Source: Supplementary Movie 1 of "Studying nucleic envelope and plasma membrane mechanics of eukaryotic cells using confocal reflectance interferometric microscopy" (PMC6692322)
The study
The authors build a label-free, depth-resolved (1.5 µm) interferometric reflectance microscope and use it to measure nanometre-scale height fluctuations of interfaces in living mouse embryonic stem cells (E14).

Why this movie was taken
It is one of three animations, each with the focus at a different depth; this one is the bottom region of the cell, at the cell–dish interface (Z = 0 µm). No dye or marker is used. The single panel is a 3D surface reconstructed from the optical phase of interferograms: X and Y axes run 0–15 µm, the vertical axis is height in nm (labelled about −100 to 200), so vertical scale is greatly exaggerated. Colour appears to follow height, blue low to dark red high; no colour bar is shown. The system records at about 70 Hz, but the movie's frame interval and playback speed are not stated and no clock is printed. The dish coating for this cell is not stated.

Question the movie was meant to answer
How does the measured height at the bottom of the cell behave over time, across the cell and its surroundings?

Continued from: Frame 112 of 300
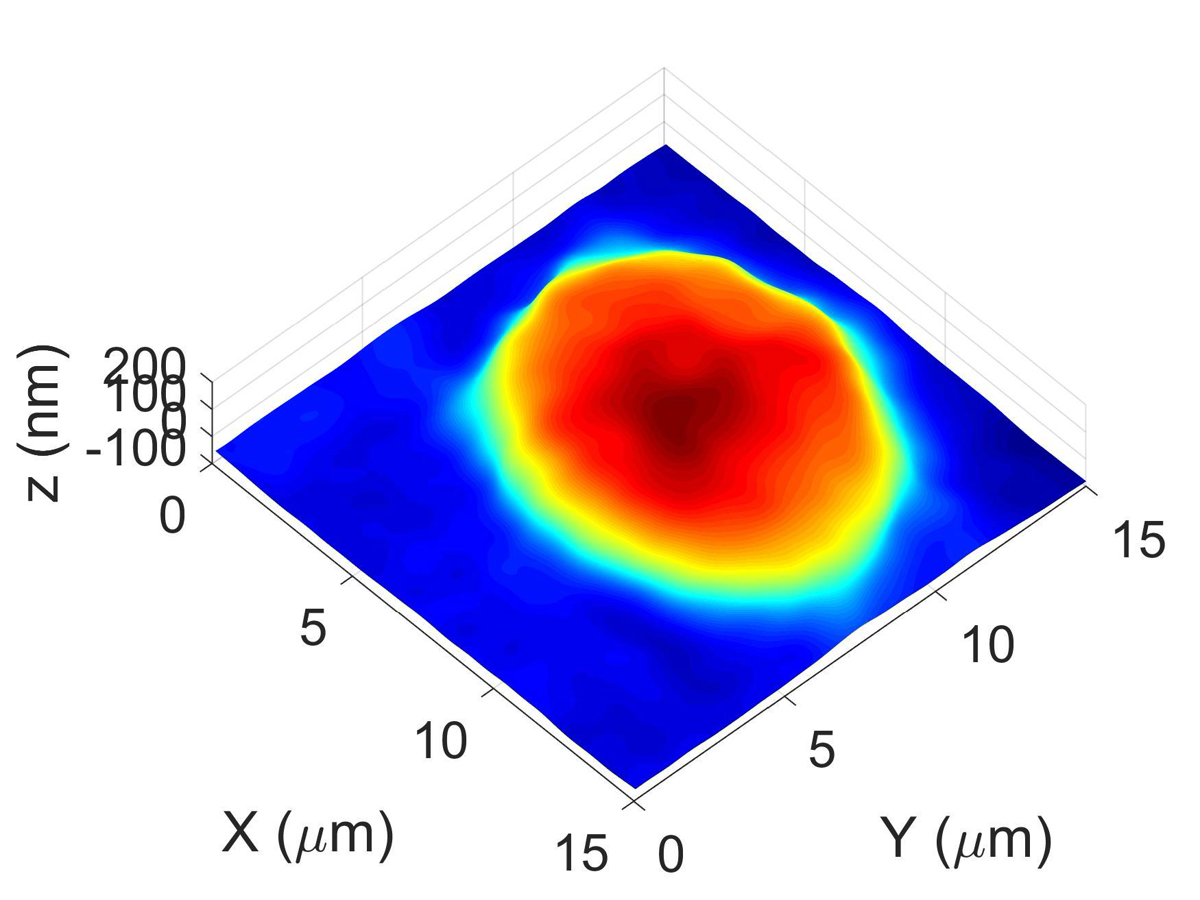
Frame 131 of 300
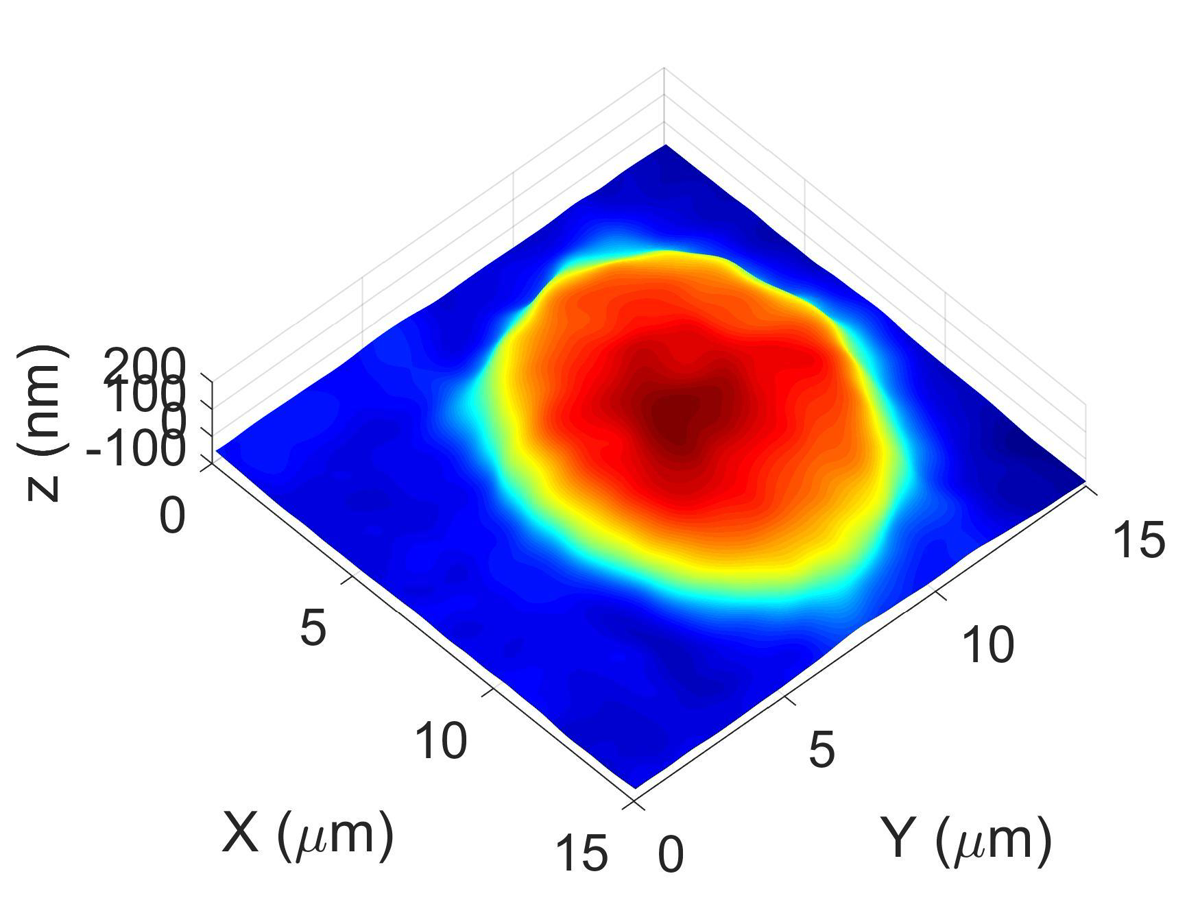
The cell's base does not visibly change over these 19 frames, about 0.3 s if the movie runs at 70 Hz. The margin keeps its bulges, with no bleb or retraction, and the lobed central peak stays in place. Its highest part varies in extent no more than it does between neighbouring frames, and the bare dish varies about as faintly.

Where the relief is nearly flat, as at the top of the peak and over the dish, even a height change of a nanometre or so can visibly shift a contour sideways. The small contour shifts in the centre could therefore include real membrane flicker, though noise explains them equally well. At the steep margin the same height change would barely move a contour, so the stillness there argues against fast sideways edge movement but says little about vertical flicker.

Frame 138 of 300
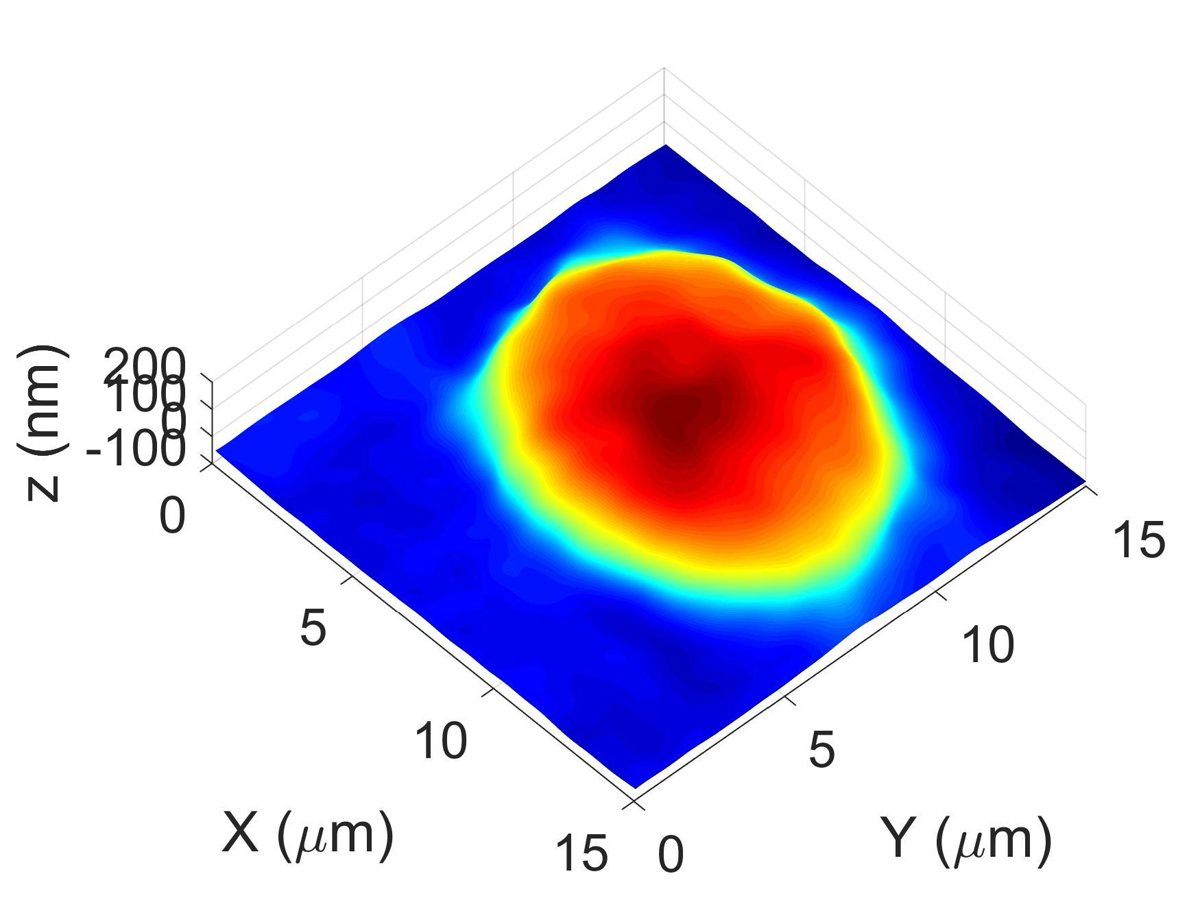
The cell's base does not visibly change over these seven frames, about 0.1 s if the movie runs at 70 Hz. Its margin and lobed central peak stay in place, and the slight changes in the peak's inner contours are no larger than the flicker between neighbouring frames or the faint variation over bare dish.

Fluid in the cleft under the cell may contribute to this short-term stillness, alongside adhesion and tension. In other membranes close to a wall, broad undulations must push liquid sideways through a thin gap, and this viscous drag slows them. If the gap here is similarly narrow, drag would slow broad motions without reducing the size of thermal ones, so a brief stretch like this could miss them. The movie shows neither the gap's absolute width nor its flow, so this remains a guess.

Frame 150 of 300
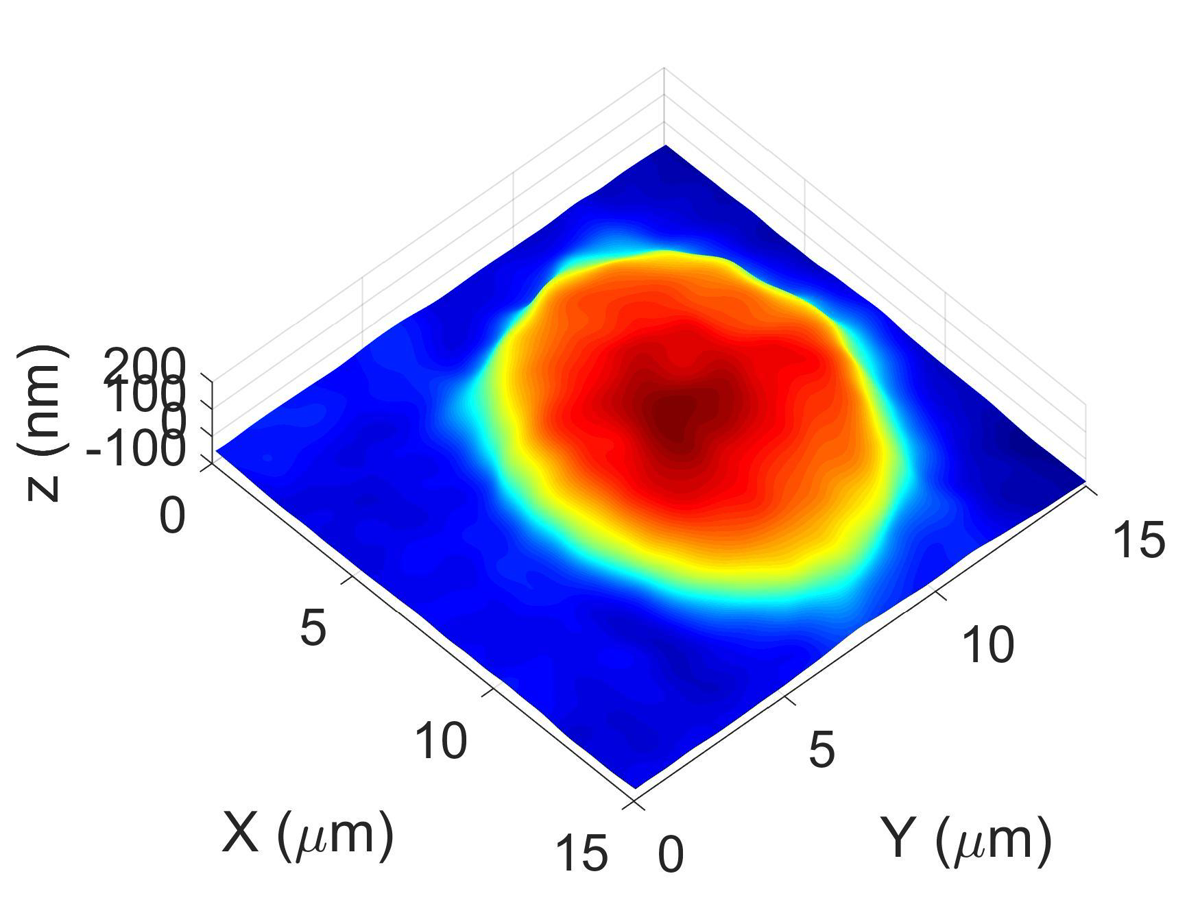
The cell's base does not visibly change over these 12 frames, about 0.2 s if the movie runs at 70 Hz. The margin keeps its small bulges without blebbing, and the lobed central peak stays in place. Its highest part varies slightly in extent from frame to frame with no lasting trend, and the bare dish shifts about as faintly.

Strong linkage between membrane and cortex may help keep the margin smooth and bleb-free. In other work on naive mouse embryonic stem cells, ezrin, radixin and moesin proteins tie the plasma membrane firmly to cortical actin, raising membrane tension and helping keep the cells round; this linkage weakens as they leave the naive state and spread. The compact footprint here would fit that state, but a recently plated or poorly adhering cell could look the same. The movie marks neither the linker proteins nor pluripotency, so this is only a guess.

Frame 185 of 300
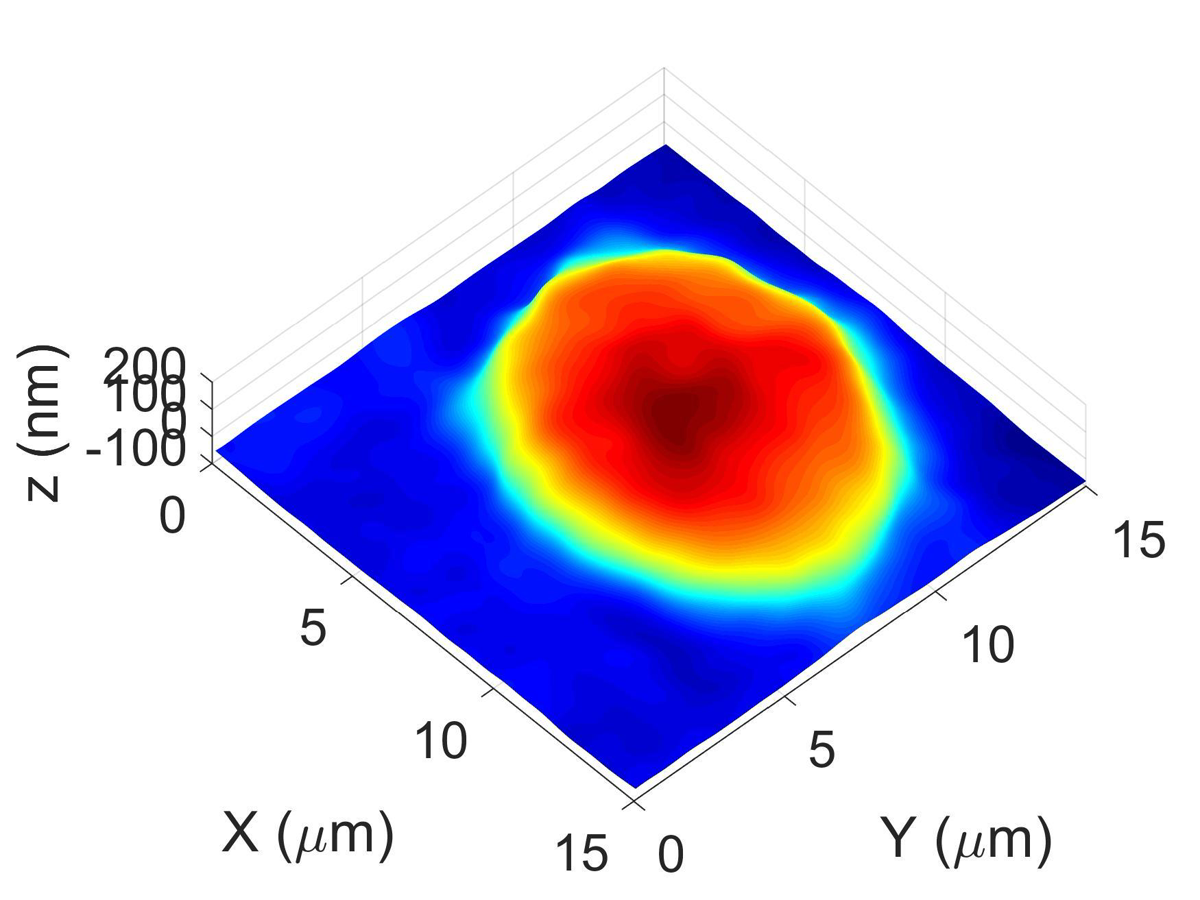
The cell's base does not visibly change over these 35 frames, about 0.5 s if the movie runs at 70 Hz. Its margin and small bulges stay in place, and the lobed peak only varies slightly in its innermost contours, without a trend. Cell and dish together drift in height by only about 2 nm, and the bare dish otherwise varies about as faintly as the cell.

Active, ATP-driven motion can be faster than slow cortical turnover. In red blood cells, ATP-dependent processes add to membrane flicker mostly below about 10 Hz (PMC7844050), and the movie so far, about 2.6 s at 70 Hz, is long enough to sample several cycles at such rates. Any comparable active motion recorded here is therefore small beside the standing relief, perhaps because the stem cell's actomyosin cortex and attachment to the dish restrain the membrane more than the thin red-cell skeleton does, or because steady light from the rigid dish dilutes the membrane's signal. The movie cannot separate active from thermal motion; comparing ATP-depleted cells would help.

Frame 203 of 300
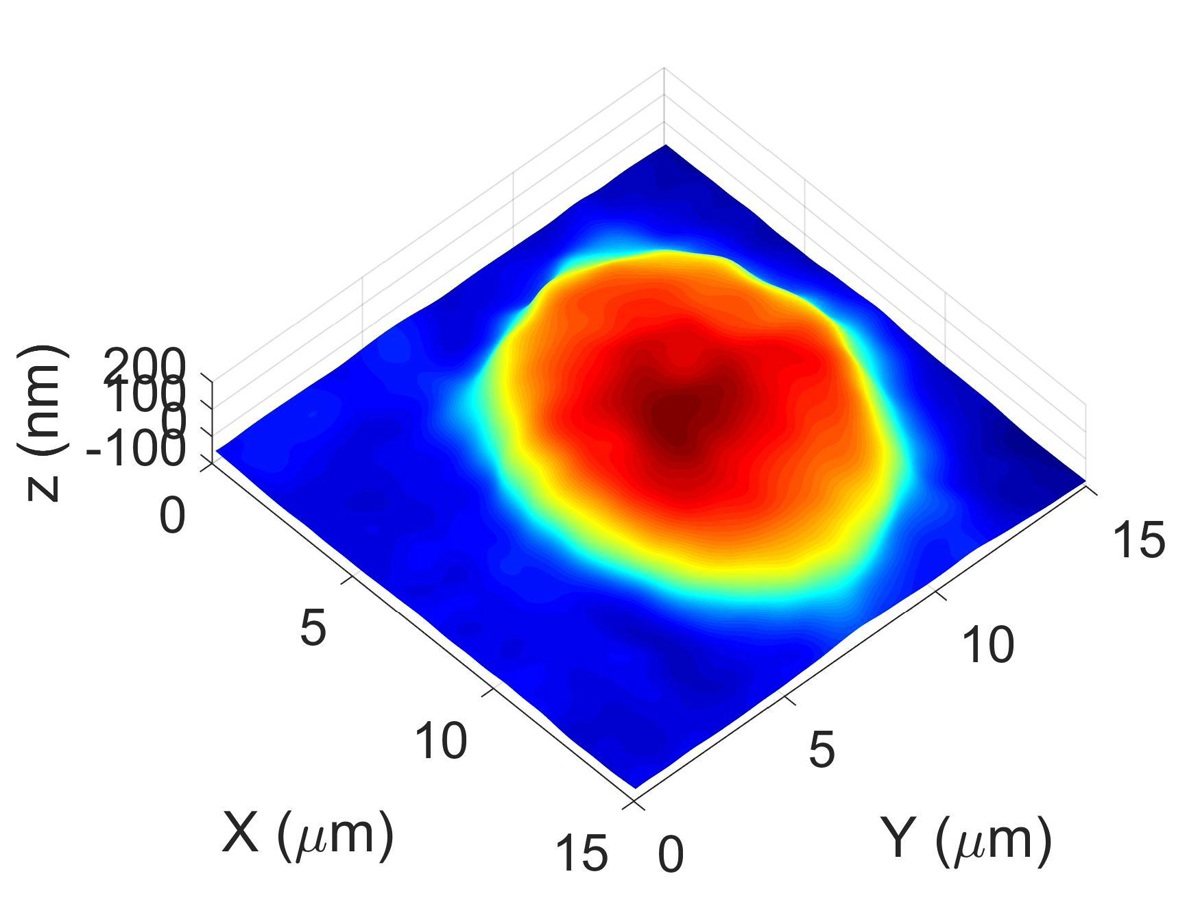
The cell's base does not visibly change over these 18 frames, about 0.3 s if the movie runs at 70 Hz. The margin neither spreads nor retracts, and the innermost contours of the lobed peak shift only slightly, without a lasting direction, while the bare dish varies about as faintly.

The longer record does narrow what could produce the lobes. An early note left small vesicles open, but the lobes have now held for about 2.9 s at that rate. In other cells, motor-driven vesicles often move around 1 µm/s, so a vesicle in steady transport would probably have carried its lobe visibly sideways by now. Tethered or crowded organelles, the underside of the nucleus and a standing membrane–dish gap all remain possible. The nucleus is plausible because it fills much of a mouse embryonic stem cell, but this single depth cannot show whether it reaches into the section.

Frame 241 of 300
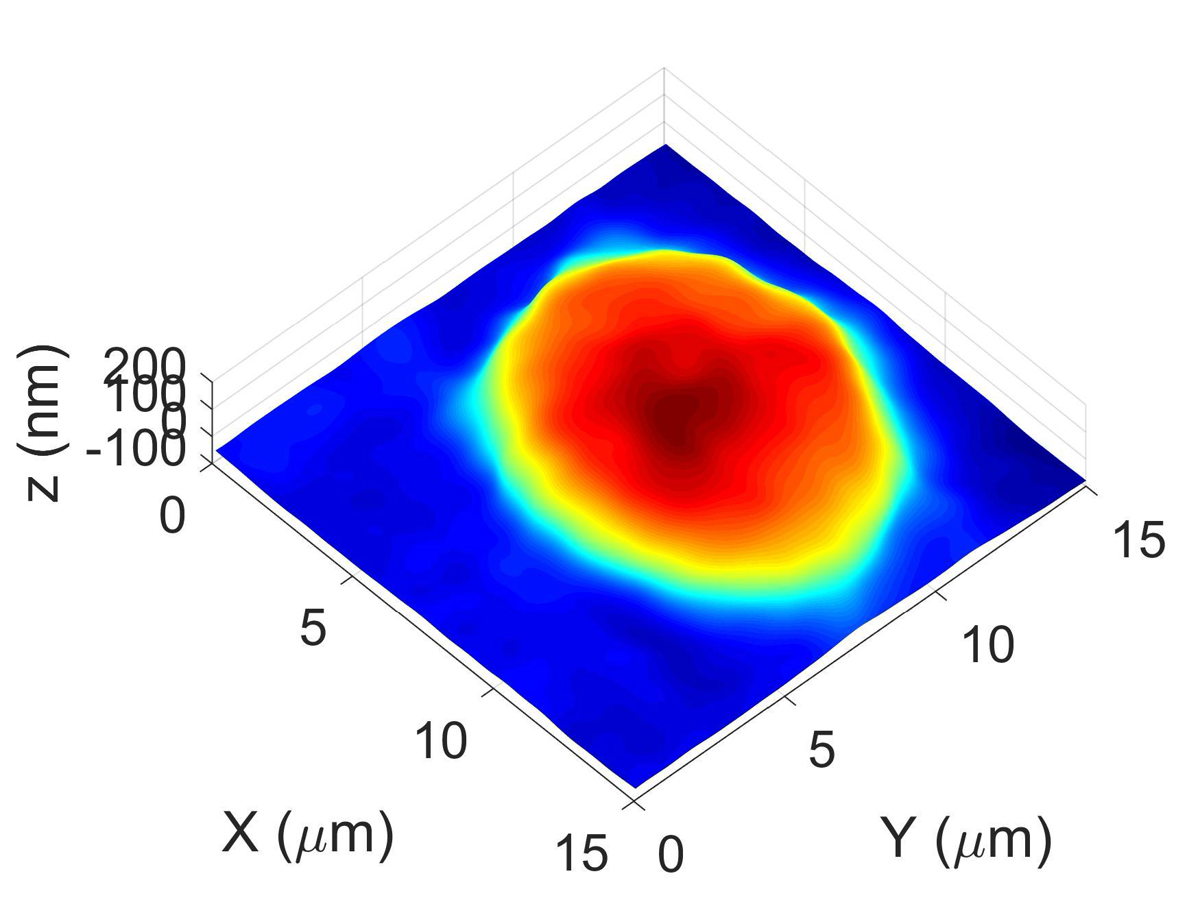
The cell's base does not visibly change over these 38 frames, about 0.5 s if the movie runs at 70 Hz. The margin stays in place, and the highest central area varies slightly in extent without a trend, no more than it does between neighbouring frames. The whole surface, dish included, wanders in height by less than 3 nm.

The longer record now limits how fast the edge of the cell body can be moving. Over about 3.4 s at that rate, the low flares where the margin bulges toward the dish have neither lengthened nor withdrawn noticeably. In other cells, growing filopodia and the fastest lamellipodia often advance at about 0.1–0.2 µm/s, enough to move an edge by several tenths of a micrometre in this time. The thick, rounded body is therefore not being pushed outward at such speeds, although slow spreading, a paused protrusion or a very thin sheet beyond the body would look the same. The flares may be short, anchored membrane extensions, or simply optical blur where the rounded edge meets the dish.

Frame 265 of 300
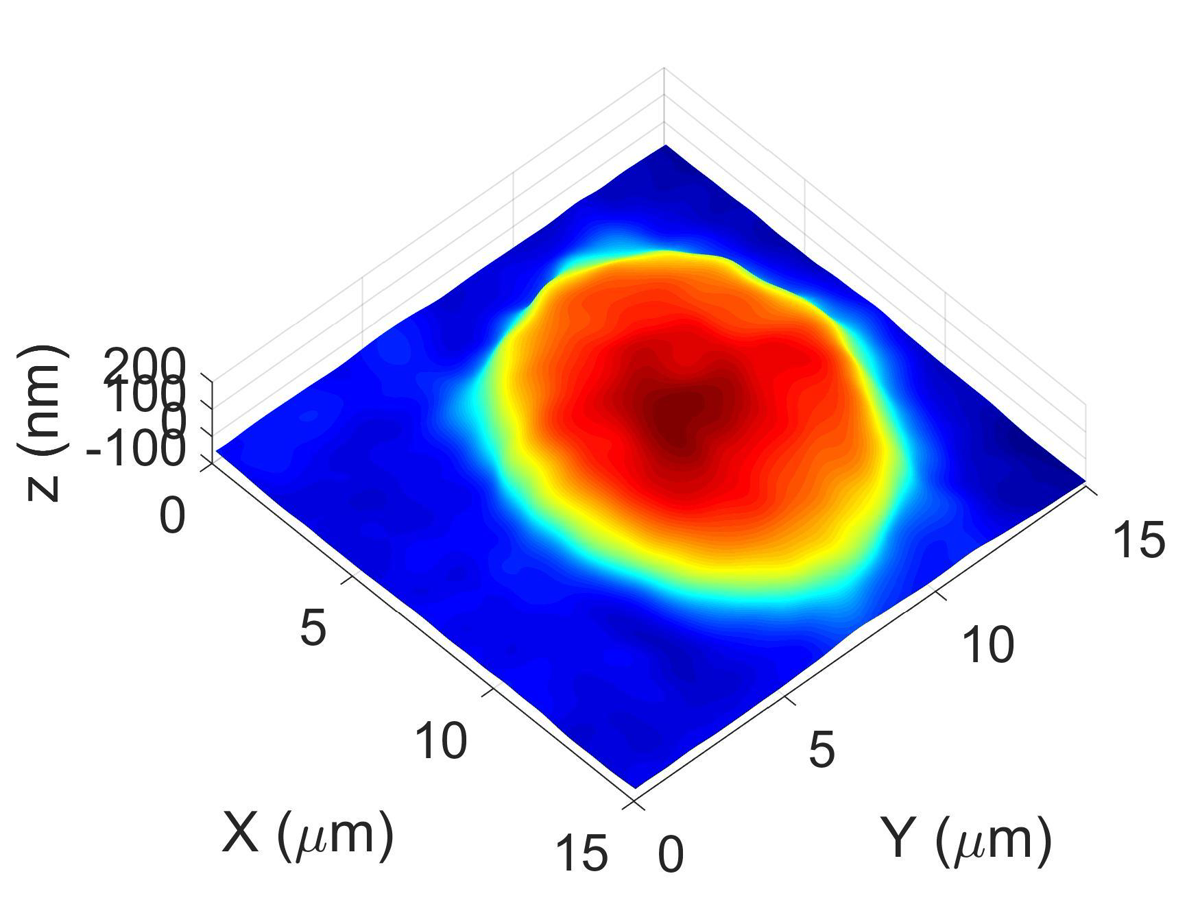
The cell's base does not visibly change over these 24 frames, about 0.3 s if the movie runs at 70 Hz. The margin and its flares keep their positions, and the highest central area varies in extent only as much as it does between neighbouring frames, with faint variation over the dish as well. Cell and dish together sink by about 2 nm, so nothing suggests that the base itself moves.

Thin protrusions could still go unseen. In other cells, lamellipodia and filopodia are often only 0.1–0.3 µm thick, and their refractive index is only slightly above that of medium, so a thin sheet or filament lying on the dish might shift the measured height by only a few nanometres, no more than the dish background. What the movie does show is that the thick, rounded cell body has not moved its edge noticeably in about 3.8 s.

